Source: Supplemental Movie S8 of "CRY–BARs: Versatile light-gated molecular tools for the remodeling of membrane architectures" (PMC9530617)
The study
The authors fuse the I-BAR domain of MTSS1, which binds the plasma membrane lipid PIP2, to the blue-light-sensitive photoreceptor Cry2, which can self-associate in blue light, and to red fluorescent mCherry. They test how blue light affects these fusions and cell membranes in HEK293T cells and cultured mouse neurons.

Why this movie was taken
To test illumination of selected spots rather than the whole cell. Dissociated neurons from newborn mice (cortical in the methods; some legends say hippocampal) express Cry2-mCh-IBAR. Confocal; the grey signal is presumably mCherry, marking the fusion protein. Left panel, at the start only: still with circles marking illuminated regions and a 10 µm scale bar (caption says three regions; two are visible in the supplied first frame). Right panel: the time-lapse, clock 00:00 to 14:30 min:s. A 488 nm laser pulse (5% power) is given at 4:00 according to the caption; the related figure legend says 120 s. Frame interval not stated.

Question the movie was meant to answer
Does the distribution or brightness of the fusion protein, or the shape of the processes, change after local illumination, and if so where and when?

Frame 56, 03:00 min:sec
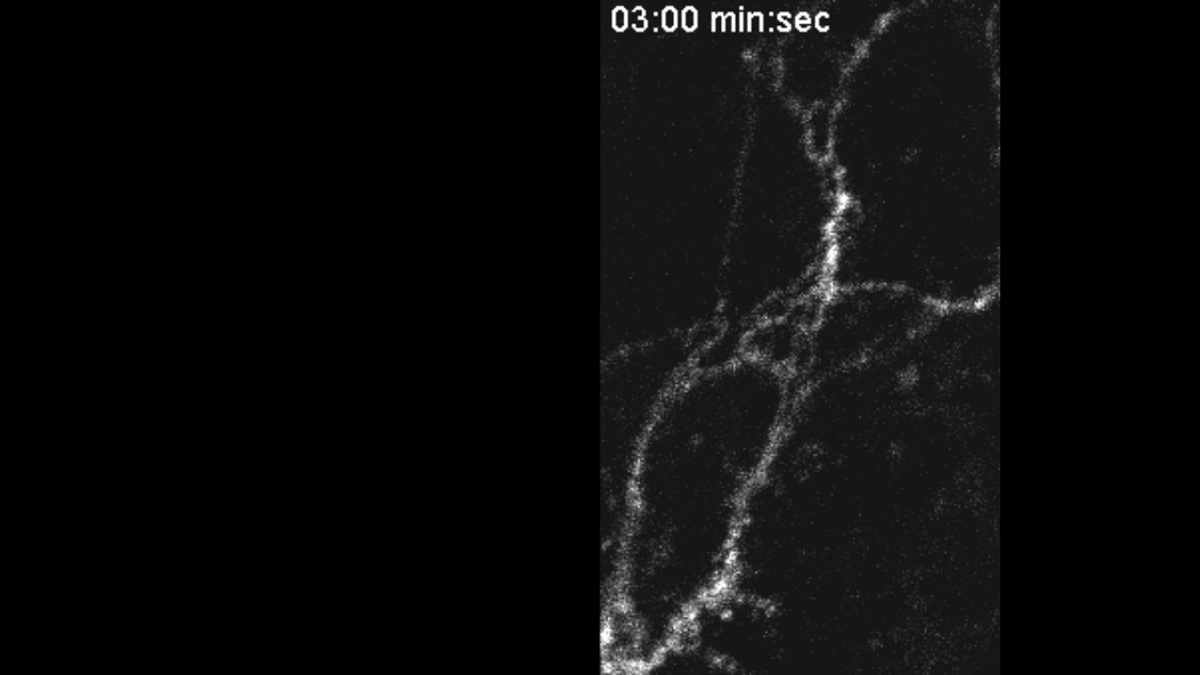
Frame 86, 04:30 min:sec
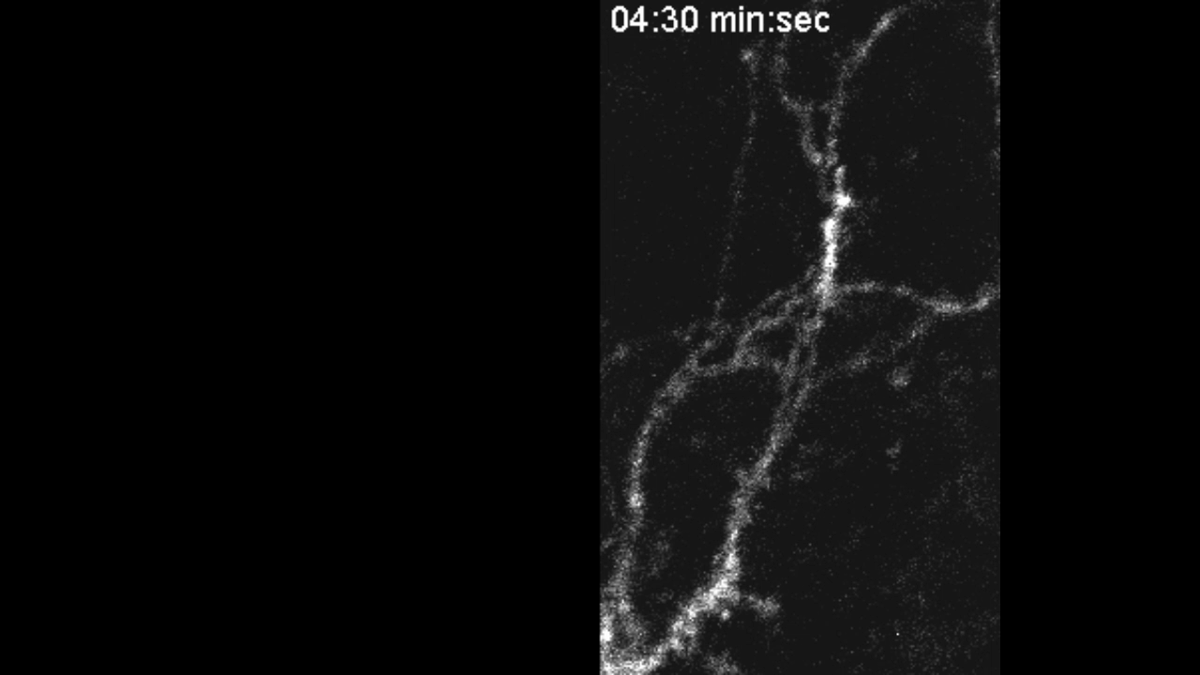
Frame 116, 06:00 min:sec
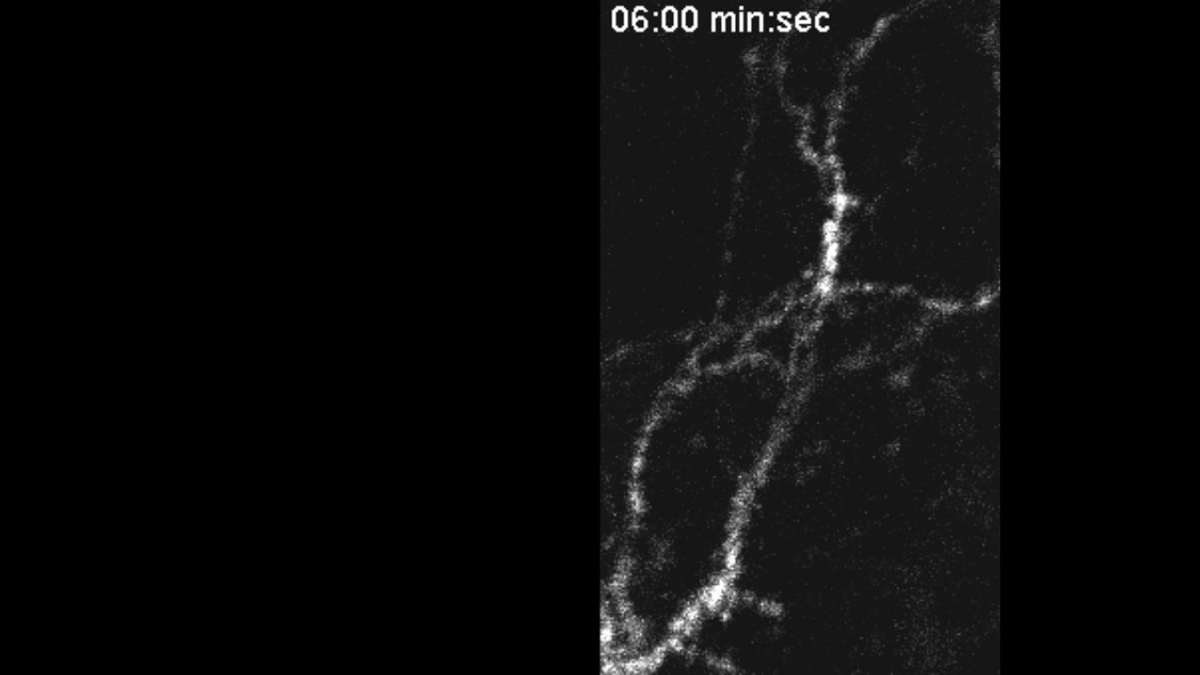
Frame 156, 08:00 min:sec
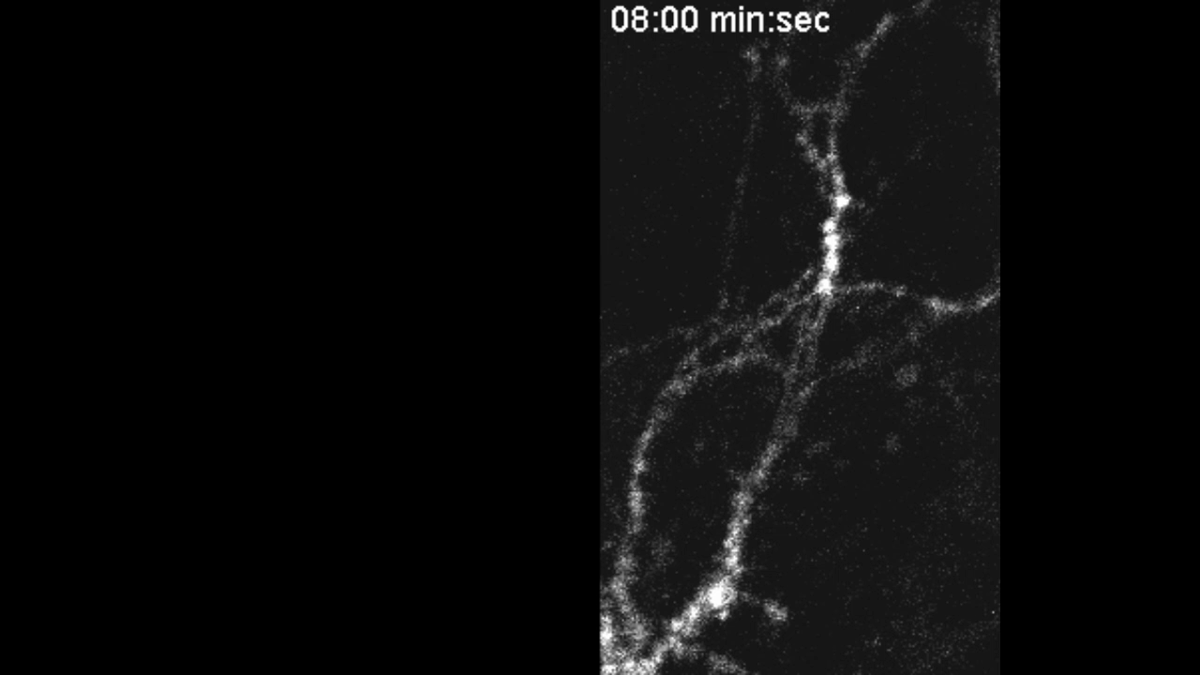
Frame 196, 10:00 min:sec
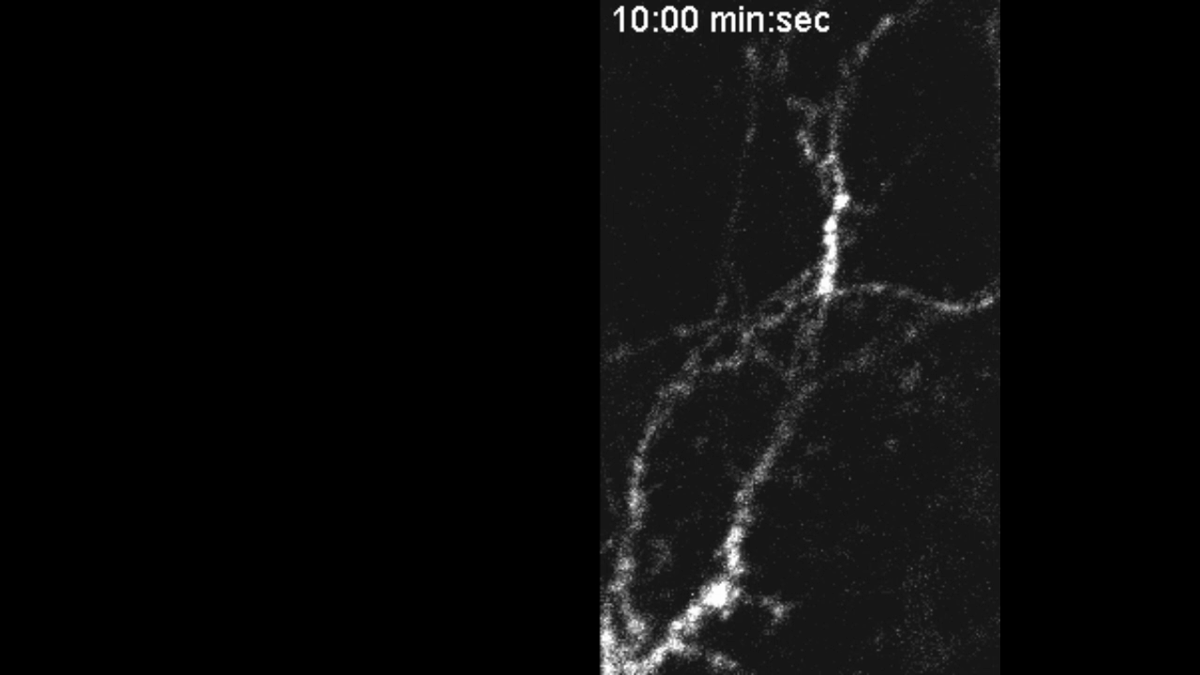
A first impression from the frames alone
Unlit neurite between two lit targets is drained while both ends gain. Seen: this stretch fades progressively while both targets brighten, ending near half its starting signal, with opposite signs on the two sides of the lower circle's border. Inference: the lit regions act as two sinks sharing one mobile pool. If so, local light does more than recruit protein: it lowers I-BAR dose in neighbouring dendrite or axon, which matters when unlit neighbouring membrane is used as the control.

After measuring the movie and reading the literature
Unlit neurites fade as lit spots gain protein
In one neuron, a light-gated membrane protein gathers at two lit spots and fades by about 40% along most of the unlit stretch between them, but other unlit branches not between the spots fade as much, so any draining of a shared supply is not special to lying between two targets.

In one neuron, 8 of 10 short bins of the unlit neurite between two lit targets lost signal beyond three pre-light standard deviations; the two bins touching the lit borders gained. The cause is untested: there is no z-stack, volume marker, or run with one target or none.

What is seen is clear. The core of the gap was flat over five images, dropped to 0.88 in the image labelled Blue Light, then decayed with a time constant of 2.7±0.3 min to 0.58. The lower lit trunk rose to 1.70 and the upper to 1.26. Border to border the gap ends at 0.79, because gain spills a few micrometres past each circle.

Ordinary artefacts fit less well. Background is constant and drift small. The pre-light slope extrapolates to 0.98±0.08, not 0.58, so steady bleaching does not suffice. Fine structure in the gap is unchanged relative to brightness, and the brightest out-of-focus blob is stable, though two faint ones dim. The top-right branch does lose fine structure, and a z shift remains possible.

The likeliest biology is that light makes Cry2 self-associate and hold the I-BAR protein on lit membrane, while mobile protein diffuses in from connected neurite and is trapped. This is inference. The gap's loss is a third to a half of the lit trunk's gain and the plane's total rises about 10%, so the soma, other planes or brighter membrane signal must contribute.

The first reader's stronger idea, that two sinks together drain the piece between them, came out against. The arm beyond the upper circle, with a target on one side, ended at 0.63; 7 of 10 unlit windows elsewhere fell below 0.90 and three did not. Loss has no dependence on distance from a lit border. The place singled out, just beyond the lower border, was already declining before light and is not the deepest. In HEK cells one zone between targets fell to about 0.72, but the cells were retracting and another zone rose.

The source paper already plots the fall: in Fig. 11B four unlit regions go from about 17 to 13 as lit ones rise, without comment in the text. Depletion of unlit membrane by local recruitment was reported for Pard3 in zebrafish (PMC4712025), and darkening outside the lit field for BcLOV4 (PMC9308134). What is left is a practical caution for this neuron: neighbouring neurite is not a neutral control. A z-stack with a volume marker and a no-target run would decide it.

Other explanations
1. Imaging bleaching (about 0.12 as main cause): for, 7 of 10 other unlit windows fade; two of the faint reference blobs fade too (8.5 to 6.4, 10.4 to 8.7), and Fig. 10B's whole-field Cry2-mCh neuron looks dimmer at 10 min. Against: no pre-light decline in the gap, onset at light, left neurite 0.96-1.05, brightest blob 18.6 to 19.3.
2. Focus or tilt change (about 0.15): for, one plane, a 1-px jump in the light image that reverses, 9-16% wider profiles, uneven loss among branches, and the top-right branch loses fine structure (0.45 to 0.35). Against: gap fine structure unchanged, blob stable, loss continues 10 min with a sign change at the lit border. A defocus in z also removes light from the plane, which my lateral blur test does not mimic, so it is not excluded.
3. Thinning or structural change (about 0.08): the bump near y=480 shrinks and declines before light; no volume marker.
4. Display rescaling: rejected, background 24.4 to 24.2.
5. Stray 488 bleaching: would be one step, but loss is progressive.

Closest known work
Nearest: PMC4712025 (opened; PhyB-PIF, zebrafish): local light enriches Pard3-EGFP-PIF6 in the lit region with 'concurrent depletion from its previous location in the surrounding cell membrane'. Same: local gain and loss from unlit membrane. Differs: two-component system, continuous light, epithelial cell.
PMC9308134 (opened; BcLOV4-mCherry, HEK): a single-component membrane-binding tool; with patterned light the cytosol darkens outside the field, and the paper warns that gain inside can be an optical effect in widefield. Differs: mostly cytosolic readout, no I-BAR, no neurites.
PMC5309899 (opened by keyword; CRY2 optoGEF-RhoA): no measure of unlit loss in the passages returned.
Seen only in search: PMC5482817, PMC5601944, PMC9763335.
What is left as new: only the spatial map of loss for an I-BAR tool in one neuron.

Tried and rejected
Two-sink test by distance: no gradient. Two-sided gap against one-sided distal arm: 0.58 against 0.63. Correlation of gap with targets: shared trend only. Mass balance: does not close. My first gap figure left out the border zones; with them loss is 21%, not 42%. Distal arm's pre-light slope is rising (+0.054±0.019 per min), so its extrapolation is not usable as a bleaching test. mmc8: dim pixels fall to about 0.84 in the right panel, but the left panel is noisy (p30 0.70-1.03) and clipping heavy; mmc7 shows no such fall. mmc4: retraction confounds; stage jumps avoided. Ten searches found no neurite-specific report.

